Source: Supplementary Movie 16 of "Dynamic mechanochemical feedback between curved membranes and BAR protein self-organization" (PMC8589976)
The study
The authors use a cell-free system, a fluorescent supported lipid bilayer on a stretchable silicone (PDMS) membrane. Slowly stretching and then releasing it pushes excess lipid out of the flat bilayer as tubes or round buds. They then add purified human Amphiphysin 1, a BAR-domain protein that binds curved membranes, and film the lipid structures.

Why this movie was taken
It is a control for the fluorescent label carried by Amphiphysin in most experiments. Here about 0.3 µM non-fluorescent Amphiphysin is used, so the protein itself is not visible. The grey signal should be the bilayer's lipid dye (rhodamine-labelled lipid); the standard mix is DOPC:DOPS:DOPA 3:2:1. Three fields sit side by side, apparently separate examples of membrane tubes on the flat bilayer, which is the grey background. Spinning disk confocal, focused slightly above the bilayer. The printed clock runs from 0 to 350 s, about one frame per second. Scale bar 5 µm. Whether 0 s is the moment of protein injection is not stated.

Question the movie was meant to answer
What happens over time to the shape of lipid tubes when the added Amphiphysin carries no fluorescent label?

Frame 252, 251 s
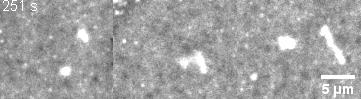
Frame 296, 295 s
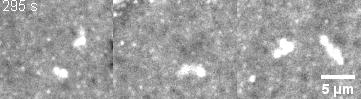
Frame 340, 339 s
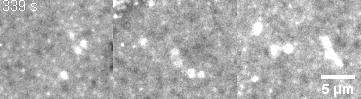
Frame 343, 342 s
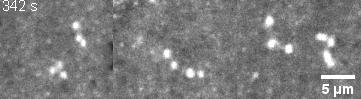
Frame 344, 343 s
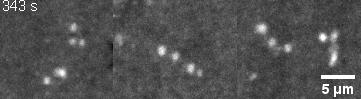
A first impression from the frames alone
Regular early pearls appear to persist as the final beads, without coarsening. Seen: at about 240 s the tube is a row of roughly four or five swellings about 1.4 µm apart. By 320-350 s the chain has four inner beads plus one outer bead. Bead number seems set at onset, and later only the links change. Inference: pearling selects a wavelength and something then fixes the pearls. Unprotected pearls would be expected to exchange liquid and merge, so narrow links may be held by a coat that blocks coarsening. This would be a pearling instability arrested and converted into a beads-on-tether state.

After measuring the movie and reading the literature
Lipid tube shows about five beads twice
In one lipid tube exposed to Amphiphysin, four to five evenly spaced swellings were seen at first and up to five beads on thin threads about 80 seconds later, but the beads could not be followed in between, so whether they are the same beads is untested.

The tests that this claim needs, tracking each bead through the folded phase and comparing with a pearled tube that lacks protein, could not be run. What follows is a comparison of two ends of one tube, out of five tubes in the movie.

When Amphiphysin acts on a wide lipid tube, the tube swells into a row of pearls whose necks become thin threads. The first reader proposed that bead number is set at onset and that a coat on the links stops merging.

At onset the middle-field tube carries regular swellings, median gap 1.4 µm on a contour near 6 µm. The detector found four in 6 of 13 frames, against 4 of 173 measured frames before pearling. It found five in none; five in frame 241 is an eye count supported by a weak fifth peak. At the end, a different detector found five beads in 7 of 36 frames, four in 19 and never more than five. The gaps are by then wider and uneven, and in frame 346 the anchor bead carries about half the signal of the others.

The minute between is not readable. The chain folds, leaves focus and is clipped. The detector found three or fewer swellings in all 62 measured frames, while the best views by eye show four or five. Merging, splitting or lipid exchange could hide there, so 'without coarsening' is not shown.

Other tubes give a loose relation between early length and final bead number, 1.2-1.6 µm per bead, but the left tubes had shortened before pearling, which breaks the relation if later lengths are used. Two labelled-protein movies could not be counted.

The paper already describes pearls, then pearls joined by thin tubes, stable for a long time, then loss of pearls (Fig. 3b). Its simulations make 2, 3 and 4 pearls in three tube lengths, about 1.3 µm apart in the longest, and hold the number for a while; all three later lose pearls. The authors told a reviewer to expect a progressive reduction. Supplementary Fig. 4c was not available to me.

The coat explanation is untested: the protein is invisible here, and lipid tubes can settle into stable pearled states without it. What is seen is a regular early row and a later chain of up to five beads. What is left as new is a spacing and a count in one tube, a small instance of known pearling.

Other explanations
(1) A protein coat actively blocks coarsening: about 8%. For: similar number at both ends; the model has protein-rich necks. Against: a review says bare lipid tubes can settle into stable pearled states (PMC13627768), so about 80 s of persistence needs no arrest; 3 of 3 simulated tubes with protein later lose pearls. No measurement here tests it. (2) Beads merged, re-formed or exchanged lipid in frames 246-315 and the matching count is coincidence: about 11%. For: unequal final beads and gaps, low automated counts in the middle. Against: folding also lowers the count, and no clear view shows more than five. (3) Noise or display artefact: about 1%. Four peaks in 6 of 13 frames against 4 of 173 before, and the late beads are plain in unclipped frames 344 and 347.

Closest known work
PMC8589976 (source, opened) is nearest: same sequence of pearling then beads on thin tubes, same protein and movie. Left as new: only a spacing of about 1.4 µm and four-to-five swellings against up to five beads, in one tube. PMC13627768 (review, opened at passages): cites Bar-Ziv and Moses 1994 and Nelson 1995 that lipid tubes can settle into a stable pearled configuration; no Amphiphysin in that passage; I did not read those primary papers. PMC6787258 (Pacsin1; opening of abstract only): pearling vesicles by a BAR-family protein, studied by simulation. PMC11706780 (axon pearls; opening of abstract only): similar shape, different system.

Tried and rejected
A strict blob detector missed visible early swellings, so its zeros were discarded. Backbone profiles worked for straight early frames but truncated late separated beads (median length 2.9 µm in the last frames), so late counts use a spot detector; the two ends are therefore not counted by one method. Early against late bead size dropped because early frames are clipped. Pearls in Movies 14 and 15 could not be counted. Needed but not possible here: 3D bead tracking, spacing against tube radius (near the resolution limit, clipped), a pearled tube without protein. Length-per-bead across tubes is too dependent on which frames give the length to count as a test.

